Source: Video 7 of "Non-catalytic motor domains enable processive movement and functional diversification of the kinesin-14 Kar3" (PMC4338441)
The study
Kar3 is a motor protein that pairs with one of two partner proteins, Cik1 or Vik1, whose motor-like head cannot bind or hydrolyse ATP. The authors purify full-length yeast motors, watch single molecules on microtubules in vitro, and ask what the partner contributes to motor behaviour and function.

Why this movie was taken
It tests the motor together with a candidate binding partner, the Ndc80 complex, a microtubule-binding complex of the kinetochore. There are no cells: purified proteins are in a flow chamber, with taxol-stabilised microtubules made from pig tubulin fixed to the coverslip, in 5 mM ATP. Blue: microtubules (far-red dye). Red: Cik1–Kar3 labelled with TMR on Kar3. Green: Ndc80 complex (488 channel; the caption says Alexa488). Spots with both red and green appear yellow or orange. Single-panel, three-colour TIRF time-lapse, one frame every 3 s, 100 frames; printed clock 0 to 297 s. Scale bar 5 µm. Microtubule ends are not labelled for polarity.

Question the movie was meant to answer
In the presence of ATP, how do the motor and Ndc80 signals behave on the microtubule over time, separately and relative to each other?

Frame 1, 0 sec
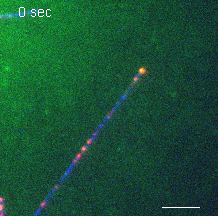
Cik1–Kar3 is a kinesin-14 heterodimer: Kar3 hydrolyses ATP, while Cik1 contributes a motor-like head that cannot. Kinesin-14s generally move toward microtubule minus ends. The Ndc80 complex is the kinetochore's microtubule-binding part; in other in vitro work, single complexes bind weakly and diffuse along the lattice without direction. Here both meet on a stabilised microtubule that should neither grow nor shrink, so any steady directional travel should come from the motor. If Ndc80 binds Cik1–Kar3, it should move with it as cargo; if the two merely share the lattice, their signals should part.

At the start, Cik1–Kar3 already occupies the main microtubule as separate spots, including a row of several about 12 µm from its visible end, with nearly bare lattice between. Some spots in that row also appear to carry Ndc80 signal, whereas others look mostly motor alone. The brightest spot, rich in both proteins, sits at the microtubule's tip, probably several molecules together. That may be the minus end, where arriving motors have collected, but a single frame cannot show polarity or movement. Much Ndc80 signal is diffuse, probably unbound complex under uneven illumination, and could hide faint Ndc80 on the lattice. Overlap at this resolution shows proximity, not binding.

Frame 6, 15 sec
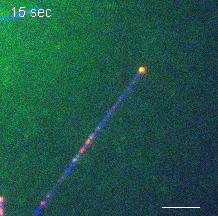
Cik1–Kar3 is walking toward the microtubule tip that carries the bright two-protein spot, so this tip is probably the minus end, though polarity is inferred from kinesin-14 behaviour. The spots in the central row advance together by about 0.9–1 µm in 15 s, roughly 60–70 nm/s, and largely keep their order. Such steady one-way progress points to ATP-driven stepping rather than diffusion. The motor spot nearest the tip closes its 1.4 µm gap within about 9 s and merges with the tip spot, which stays put, so motors that arrive there can remain, at least briefly.

Not all motors move: far from the tip, one spot hardly shifts while a fainter one emerges ahead of it from about 9 s, perhaps leaving a mixed cluster with an inactive or stuck member.

Ndc80 remains at the tip. At 15 s a spot bearing both proteins appears behind the row, where neither signal stood out at 12 s, so motor and Ndc80 probably landed together from solution. That would fit an association formed before reaching the microtubule. It has not yet been followed, so cargo transport is not yet shown.

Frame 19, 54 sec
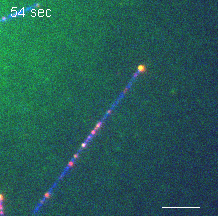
Cik1–Kar3 now appears to carry Ndc80 along the lattice. The two-protein spot that landed behind the central row moves about 2.1 µm in 39 s (roughly 55 nm/s) toward the presumed minus end, with Ndc80 signal in nearly every frame. Free Ndc80 would be expected to diffuse back and forth, so this steady shared motion favours motor-driven transport, though the chemical contact remains unseen. A second motor spot behind it shows clear Ndc80 from about 42 s as its motor signal also brightens, so it may have gained a motor–Ndc80 complex rather than Ndc80 alone.

Speeds vary. A motor in the row stops by about 30 s, roughly 10.5 µm from the tip, while an Ndc80-bearing spot continues ahead of it. A bright, mostly Ndc80-free motor spot covers about 3.5 µm from 21 s (around 105 nm/s) and gains on the mixed spots. Ndc80 might add drag, but so few spots cannot establish that.

The spot I called possibly stuck starts creeping forward after about 27 s, so it was only paused. An Ndc80-bearing motor merges with the tip by about 33 s, after which the tip's Ndc80 signal is about 40% stronger, consistent with delivery.

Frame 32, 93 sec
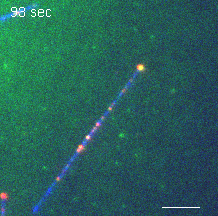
Cik1–Kar3 keeps carrying Ndc80 toward the tip, strengthening the transport reading. Both mixed spots continue one way with Ndc80 signal recurring on the motors, although they now average only about 30 nm/s. The leading one has therefore slowed, perhaps because of pausing, drag from extra Ndc80 or lattice contacts, or obstruction by motors ahead.

The bright, motor-rich spot initially advances at about 60 nm/s and catches the second mixed spot by about 72 s. Thereafter they form an elongated, two-protein cluster that moves on together more slowly. This could be queueing on one track or physical association; their overlap prevents saying whether one passed the other.

Other motors remain quick: one near the tip covers roughly 150 nm/s and merges there by about 72–81 s. The formerly paused rear motor, now with intermittent Ndc80 signal, speeds up to about 70 nm/s and covers 2.6 µm, while the motor that had halted in the row sets off again after about 66 s. Both pauses were therefore reversible, so neither motor was permanently inactive. The tip still retains both proteins.

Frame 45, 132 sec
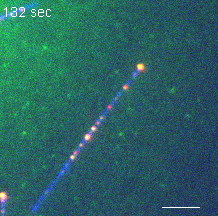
Cik1–Kar3 now gains Ndc80 while walking and keeps hauling it toward the presumed minus end. The formerly paused rear motor covers about 3.4 µm in 39 s (roughly 87 nm/s), and its Ndc80 signal roughly doubles while its motor signal changes much less. Ndc80 can therefore probably join a motor already on the track, and gaining it need not slow the motor. The leading mixed spot still averages about 35 nm/s, whereas a mostly motor-only spot ahead moves at about 70 nm/s. Molecule number, lattice contacts or local crowding may set the slower pace. That brighter motor has pulled away, so it is not the obstruction, though fainter motors remain just ahead.

The elongated mixed cluster compacts by about 114 s and travels as one spot at about 44 nm/s. Its components staying together favours association somewhat over chance queueing, but does not prove it.

On a neighbouring microtubule, the tip lacks visible Ndc80 at 93 s but shows it strongly from 99 s. It had also been strong at 84 s, and this end shifts between frames, so the change may reflect motion out of view or focus rather than new binding. Ndc80 spots off the microtubules barely move, probably stuck to the glass.

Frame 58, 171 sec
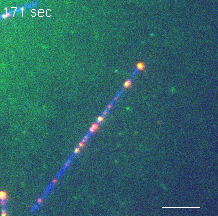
Cik1–Kar3 is now bunching along the track while still taking Ndc80 toward the presumed minus end. The leading mixed spot and the cluster behind it each advance about 1.5 µm (roughly 40 nm/s), with Ndc80 persisting.

Near the tip, a motor with Ndc80 signal lingers about 3 µm short of the end. A faster motor (about 100 nm/s) and an Ndc80-bearing spot catch up by about 159–165 s, leaving a brighter two-protein spot that has barely advanced. Motors can thus accumulate away from the end, perhaps at a lattice defect or through a stuck member.

The cluster becomes elongated again from about 150 s, with motor-rich and Ndc80-rich parts, so its earlier compaction is weaker evidence for stable association than I suggested. A follower joining from behind could explain this.

Two motors become clear near the opposite end and walk inward, one at about 70 nm/s, probably after landing from solution. Ndc80 is not conspicuous on them, suggesting that motility does not require it.

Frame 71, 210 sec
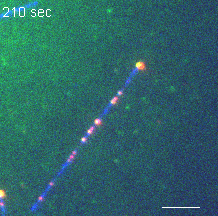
Cik1–Kar3 carries more Ndc80 into the tip accumulation, and the blockage just short of it proves temporary. The two-protein spot there moves forward and by 183 s resolves into at least two parts. Both merge with the tip by about 204–210 s, accelerating to roughly 100 nm/s. The tip stays put and its combined Ndc80 signal rises as they merge, as delivery would predict, though whether it keeps the added protein cannot yet be judged.

The leading mixed spot also speeds up, to about 73 nm/s, still bearing Ndc80, so bound Ndc80 does not fix a slow pace. The cluster behind compacts again by 192 s but drops to about 24 nm/s while followers close in. Its many motors may be impeding each other or include a poorly active one.

Further back, motors without conspicuous Ndc80 also bunch as a faster one (about 95 nm/s) catches a slower one, so bunching probably needs no Ndc80. The rearmost motor halts by about 180 s at nearly the same place, about 22 µm from the tip, where another paused in the opening seconds. A lattice defect or surface contact there is as likely as a faulty motor. Another motor appears ahead of it by 192 s and walks off.

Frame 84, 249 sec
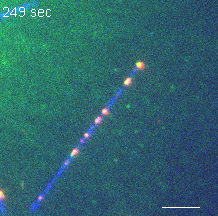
Cik1–Kar3 keeps taking Ndc80 toward the presumed minus end, and bunching again seems to slow it. The Ndc80-bearing leading spot gains on the motor just ahead, at about 90 nm/s to 237 s. It then fuses with it into one brighter two-protein spot that advances at only about 35–40 nm/s, probably because motors sharing a track impede each other or a slow member sets the pace. A fainter motor leaves its front from about 237 s.

The cluster behind regains about 41 nm/s, while a third Ndc80-bearing spot slows to about 18 nm/s.

Further back, one motor leaves the motor-rich bunch and a follower joins it by about 228 s. The bunch's motor signal then rises by about a third, and Ndc80 appears on it at 231 s. Ndc80 may thus have landed with additional motors, rather than alone. Another motor, without conspicuous Ndc80, follows at about 85 nm/s; the rearmost stays put.

No bright spot reaches the tip, and its Ndc80 falls by about a fifth from its level during the last arrival, so loss or bleaching may offset delivery. A dip at 246 s lasts one frame and is probably the end swinging out of focus.

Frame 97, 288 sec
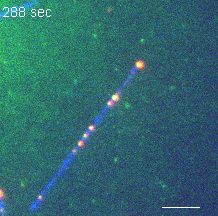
Cik1–Kar3 completes a long haul of Ndc80 to the presumed minus end. The leading two-protein spot, traceable since it landed at 15 s, covers its remaining 2.7 µm at about 70 nm/s, twice its pace just after fusing with the motor ahead. It has crossed nearly 14 µm at about 52 nm/s overall, with Ndc80 in almost every frame. Bunching therefore did not slow it lastingly. It stretches from 255 s, with Ndc80 stronger at its rear; the front part merges with the tip by about 270 s and the rear by about 285 s, so it was a loose group.

The next cluster speeds up to about 60 nm/s while its follower, at about 70 nm/s, closes the gap from 1.6 to 1.0 µm; both carry Ndc80. Further back, one motor leaves the bunch by 261 s with little Ndc80, then shows clear Ndc80 from about 279 s without a comparable rise in motor signal, probably by picking it up. The rearmost motor stays halted, its Ndc80 signal slowly rising.

A faint, Ndc80-rich spot moves about 1.1 µm tipward between 273 and 282 s, with faint motor signal beside it throughout. It is probably motor-borne too, though four frames cannot exclude diffusion.

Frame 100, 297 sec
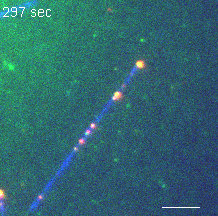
Cik1–Kar3 is still walking with Ndc80 as the movie ends, and another merger is under way. The leading two-protein cluster advances about 0.3–0.4 µm in 9 s (roughly 40 nm/s). Its follower covers about 0.8 µm (roughly 90 nm/s), narrowing the gap from about 1 to 0.6 µm until the two barely resolve. A faint motor with little Ndc80 is by then about 1.5 µm ahead of the cluster, having probably left its front, which fits loosely grouped motors rather than one fixed complex.

The four spots behind keep their order at roughly 20–50 nm/s with Ndc80 signal varying, while the rearmost motor stays halted. The tip retains both proteins. An Ndc80 patch away from the microtubules appears only in the last frame, probably an aggregate touching the glass.

Altogether, motors move with or without visible Ndc80, whereas bright Ndc80 spots on the lattice almost always coincide with motor signal, and sustained Ndc80 travel is seen only with Cik1–Kar3. This supports motor-driven transport, though not proof of direct binding.

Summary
Cik1–Kar3 uses ATP to walk one way along the stabilised microtubule, and Ndc80 travels with many of the motors. From 0 to 15 s, a row of motors advances together at about 60–70 nm/s toward a tip already holding both proteins. This is probably the minus end, because kinesin-14s generally walk that way. At 15 s a spot bearing both proteins appears on the lattice. It walks nearly 14 µm at about 52 nm/s with Ndc80 in almost every frame, fuses with a motor ahead by about 249 s, splits, and reaches the tip in parts by about 270 and 285 s. Speeds range from about 20 to 150 nm/s. Motors pause, catch one another, bunch and sometimes separate. Another two-protein group stalls about 3 µm short of the tip until about 168 s, then merges there by 204–210 s, and a further merger is under way at 297 s. The tip holds both proteins, apart from brief Ndc80 dips. One motor near the opposite end halts by about 180 s and stays, so not every bound motor walks.

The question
The movie answers this partly: clearly for joint movement, poorly for Ndc80 alone. Cik1–Kar3 moves steadily one way with or without visible Ndc80 (15 s; inward-walking motors by 171 s). Ndc80 shows sustained directional travel only together with motor signal. About 93% of bright Ndc80 spots on the lattice lie on a motor spot, against 14–34% expected by chance. This supports motor-driven cargo transport. Ndc80's own behaviour remains unresolved: single yeast complexes stay on microtubules only about 3 s (PMC6516834), one frame here, and diffuse background could hide them. The faint Ndc80-rich spot at 273–282 s moves tipward with faint motor signal. Overlap does not prove direct binding, and polarity is inferred. Ndc80 without motor and motor without ATP would be needed as controls.

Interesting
1. The tip holds motor and Ndc80 for the whole movie, yet does not keep brightening: the rise during arrivals at 195–210 s fades by 213–243 s. Cik1–Kar3 may hold on after running out of track while some molecules leave or bleach. The near-saturated signal makes this moderately sure. Photobleaching the tip, or washing out free protein, would separate retention from exchange on polarity-marked microtubules.

2. Ndc80 seems to reach motors in two ways. Motor and Ndc80 appear together at 15 s and rise nearly together on a bunch at 228–231 s, suggesting joint landing. But a walking motor roughly doubles its Ndc80 between 93 and 132 s, and another gains it after 261 s, without comparable motor gain. I am moderately sure of both, less of the source. Adding Ndc80 to moving motors, with Vik1–Kar3 for comparison, would test this and whether Cik1 matters.

3. Two motors stop at nearly the same place, about 22 µm from the tip: one pauses until about 27 s, the other halts from about 180 s. Pauses also occur in the study's motor-only movie, so they do not need Ndc80. A lattice defect or surface contact could explain the repeat; with two motors it could be chance. Mapping many stops on one microtubule, with and without Ndc80, would tell.

